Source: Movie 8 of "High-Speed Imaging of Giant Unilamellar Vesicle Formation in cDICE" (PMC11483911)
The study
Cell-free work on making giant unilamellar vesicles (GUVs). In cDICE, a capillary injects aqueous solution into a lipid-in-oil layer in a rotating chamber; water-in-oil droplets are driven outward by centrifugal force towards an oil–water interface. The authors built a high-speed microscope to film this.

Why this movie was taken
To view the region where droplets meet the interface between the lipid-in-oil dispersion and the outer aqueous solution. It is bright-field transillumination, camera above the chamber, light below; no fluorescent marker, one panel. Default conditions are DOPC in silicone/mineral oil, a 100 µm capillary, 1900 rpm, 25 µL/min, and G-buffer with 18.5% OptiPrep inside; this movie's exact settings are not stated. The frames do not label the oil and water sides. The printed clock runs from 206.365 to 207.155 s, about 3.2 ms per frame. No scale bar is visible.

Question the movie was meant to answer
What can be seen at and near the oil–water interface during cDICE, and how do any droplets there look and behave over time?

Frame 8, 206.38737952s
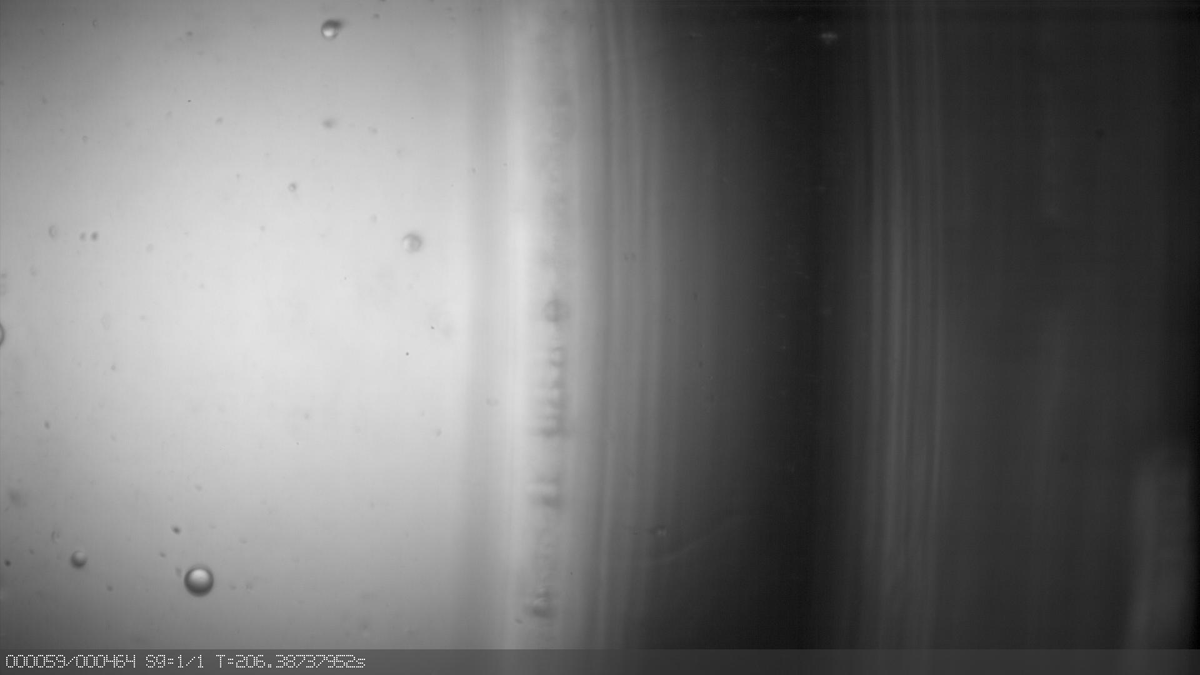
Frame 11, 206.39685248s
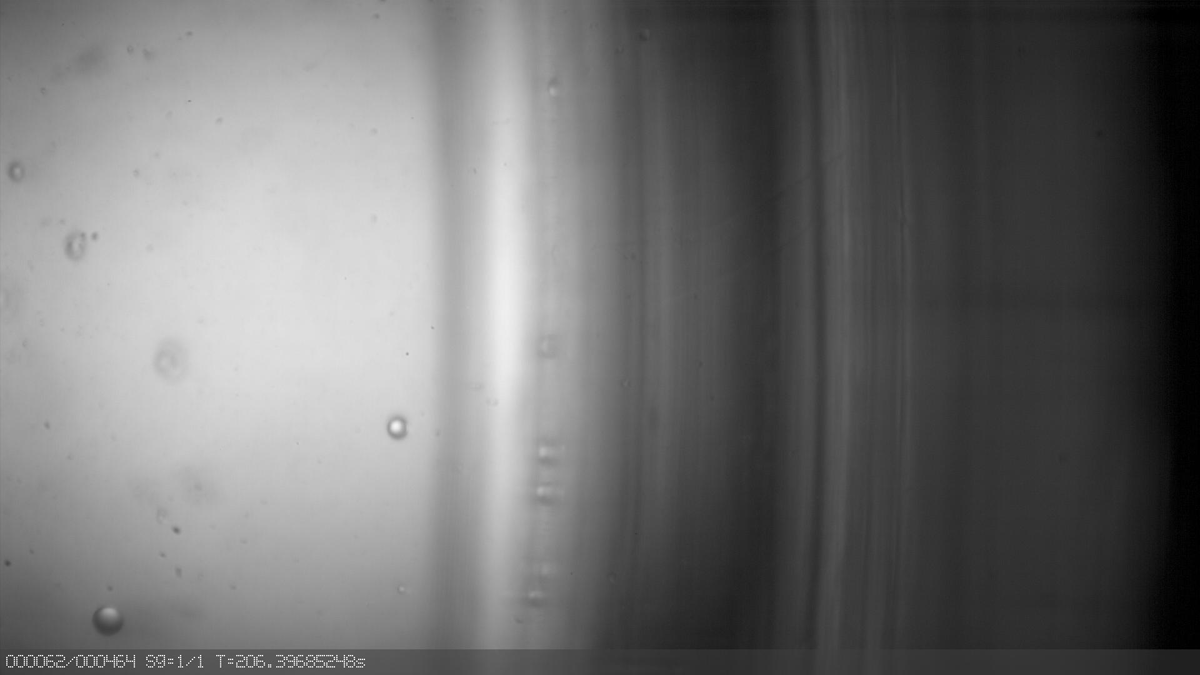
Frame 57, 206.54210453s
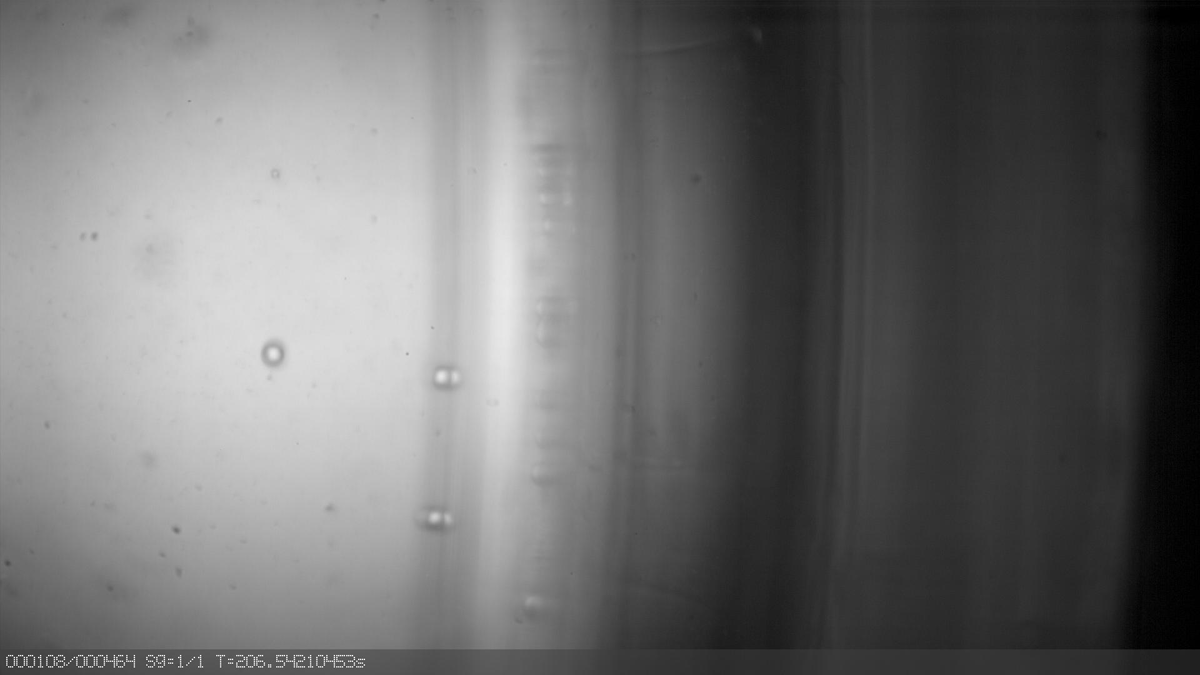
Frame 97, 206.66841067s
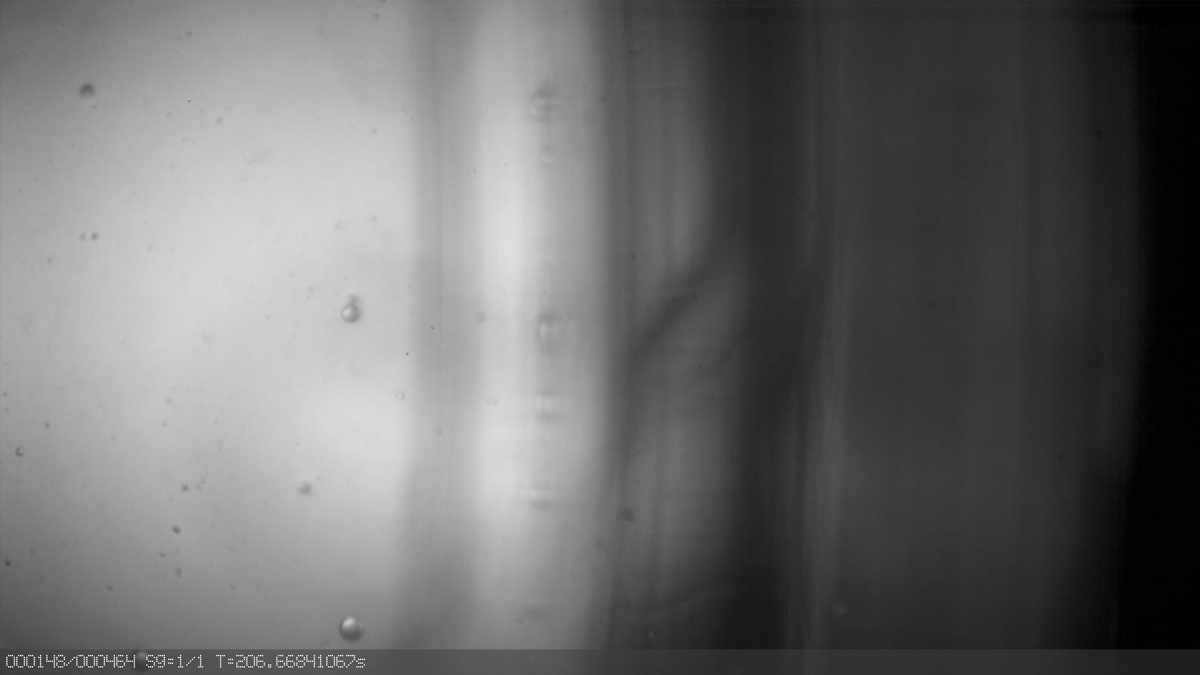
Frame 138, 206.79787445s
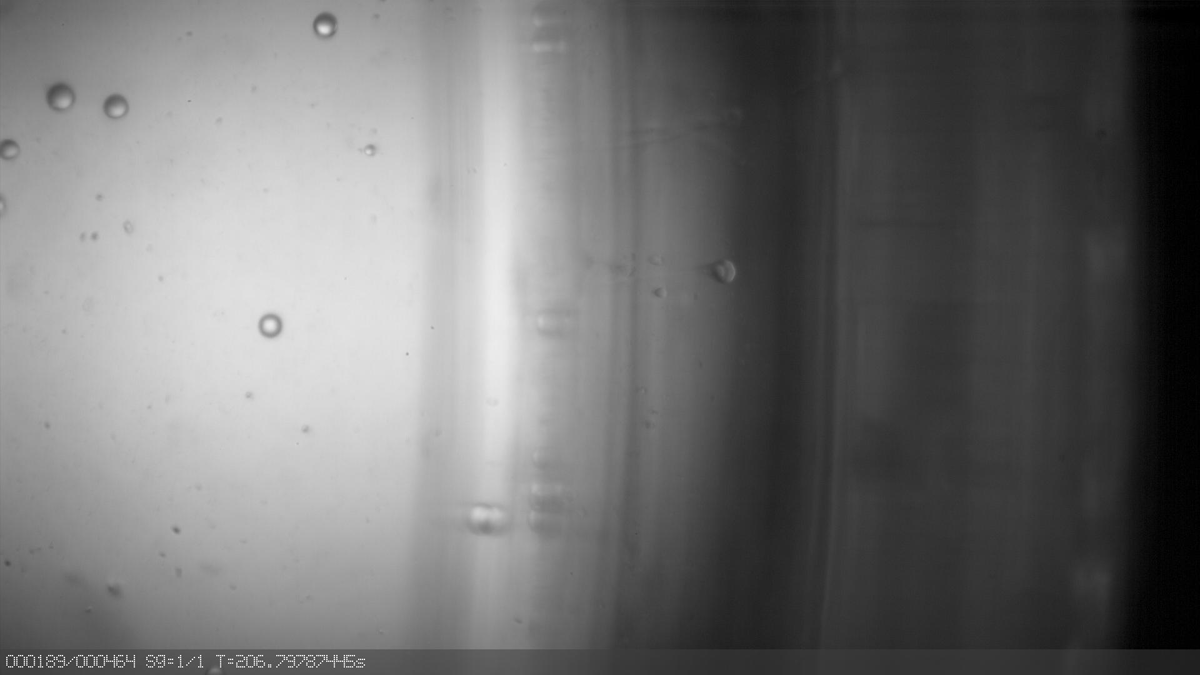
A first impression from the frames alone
Trails behind outward-moving bodies might be leaking dense contents rather than oil or lipid threads. Seen: thin, low-contrast trails run inward from small bodies at frames 57, 72, 129 and 136. Some look like two parallel edges (frames 108, 129, 136), as a column or wake might. The notes report bodies of this kind moving outward turn by turn. Inference: OptiPrep raises both density and refractive index, so solution leaking from a droplet that ruptured on transfer could leave a dense, refracting streak. The same picture would then report failed encapsulation instead of a lipid or oil tether. Bright field cannot separate the two.

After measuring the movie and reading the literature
Trails behind crossing droplets: leaked contents or oil?
Droplets that break through the oil–water boundary really do leave long, faint trails; the authors call these oil tails, leaked droplet contents would explain them about as well, and this unstained movie cannot tell the two apart.

In cDICE, water droplets are spun outward through oil and should cross into water wrapped in two lipid layers. The question is what the faint trails beyond the interface are made of. The deciding test, separate dyes for contents and oil or index matching, was not done and cannot be run on this movie, so the material remains unknown.

The trails themselves are real. They appear in 5 of 5 frames the first reader named and in many more. Ten frames make one turn, so the same liquid can be revisited. Trails and heads return with about the same shift as the droplet row, and a ridge was found again in 64 of 74 cases. That excludes lens dirt. In 9 of 9 hand-checked pairs, heads with trails moved outward, at a median of about 6 mm/s.

The source paper already shows them. Fig. 5c is evidently frame 72, labelled "comet tails", counted as 58 of 347 droplets and read as dragged oil. It says bursting was not seen, yet reports inner-solution components in the outer solution. What is left as new is a rival reading: that the tails are the leak.

Three inferences lean that way. At ordinary tension an oil thread should bead within milliseconds, yet trails remain lines over a 32 ms turn. Oil should float inward, yet 3 of 3 knots I could follow, on two trails, moved outward. And contents do reach the outer solution.

Other results speak against it. Two of four enlarged pairs carry knots, as a beading thread would. Heads move at about the speed of full-density droplets, so most contents stay inside. At ultra-low tension oil threads could last seconds. A solute-rich wake behind an intact droplet would look alike.

The two tests the movie allows gave no support. Contrast fell in 8 of 9 pairs, but position in the field and selection can explain it. Width grew in only 3 of 9, and diffusion over these times is just 4-7 µm, so the first reader's broadening test cannot work at this resolution.

Repetition is not testable: Movie 9 has five frames of one stuck droplet, and Movie 1 shows the capillary.

I put partial leakage at 0.35, oil tails at 0.3, an aqueous wake at 0.22 and a lipid tube at 0.1: a slight lean, not a finding. If dyes showed leakage, part of the paper's 17% would count leaking droplets rather than incomplete oil drainage.

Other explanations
1. Oil/lipid comet tail, the authors' reading: about 0.3. For: Bond number of order 1, slow film drainage, their contrast argument; a two-walled column behind the frame-27 head; knots in 2 of 4 enlarged pairs. Against: lines persist for a turn, and 3 of 3 followed knots move outward. Head speed does not exclude a thin coat; about 24% oil by volume would make a head neutral (inference).
2. Entrained water of different solute content, a schlieren wake behind an intact droplet: about 0.22. For: low contrast, intact-looking heads, no rupture needed. Against: needs a solute gradient near the interface, not shown, though earlier bursts could make one.
3. Lipid tube or multilamellar thread at very low tension: about 0.1. For: persistent, curved. Against: edges tens of µm apart, though defocus may widen them.
4. Optical, dirt or rotation artefact: under 0.03. Trails co-move with the row, and rotation blur would run vertically.

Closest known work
Nearest: PMC11483911 (source; opened). Same trails in the same recording, read as oil, with bursting raised separately. What is left as new is only the suggestion that the tails themselves are leaked contents, and the turn-by-turn motion of heads and knots.
PMC12281611 (opened by passages): modified cDICE with FITC and varied OptiPrep; over 92% of GUVs judged filled; quotes 40% conversion of naked droplets in original cDICE. No interface trails in the passages read.
PMC10144487 and PMC6856842 (openings only): emulsion-transfer review and optimisation; not opened.
Abkarian 2011 is known only as cited. Searches in checks found no paper reading such trails as leaked contents; they cover titles and abstracts only.

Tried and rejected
Measurements that failed or went against leakage:
- Fading: contrast was lower one turn later in 8 of 9 hand pairs and equal in one (68/78); the 17 strongest fell from 0.113 to 0.043. But trails always travel from bottom to top of the field and bottom rows score higher anyway (97th percentile 0.061 against 0.029-0.044), and the reverse-time test (0.031 to 0.034) shows position and selection can account for it. Rejected.
- Broadening: edge separation over a turn went 8 to 8, 9 to 5, 11 to 17, 7 to 11, 8 to 7, 7 to 7, 8 to 10, 13 to 5, 10 to 9 px: wider in 3 of 9. Diffusion predicts only 4-7 µm, so no support and no test.
- Smoothness: 2 of 4 enlarged pairs have knots; not counted over all trails.
- Head speed fits a dense body near full inner density; against large loss of contents. Head size was judged by eye.
- Refraction polarity: oil and OptiPrep both have a higher index than buffer, and sides swap between turns (27, 37).
- Automatic head pairing gave many false pairs; only hand-checked pairs are used.
- Trail-band cross-correlation at lag 10 had no secure peak (z 3.7).
- Checks gave no result. All 40 calls were used, so nothing further was run after the first draft.

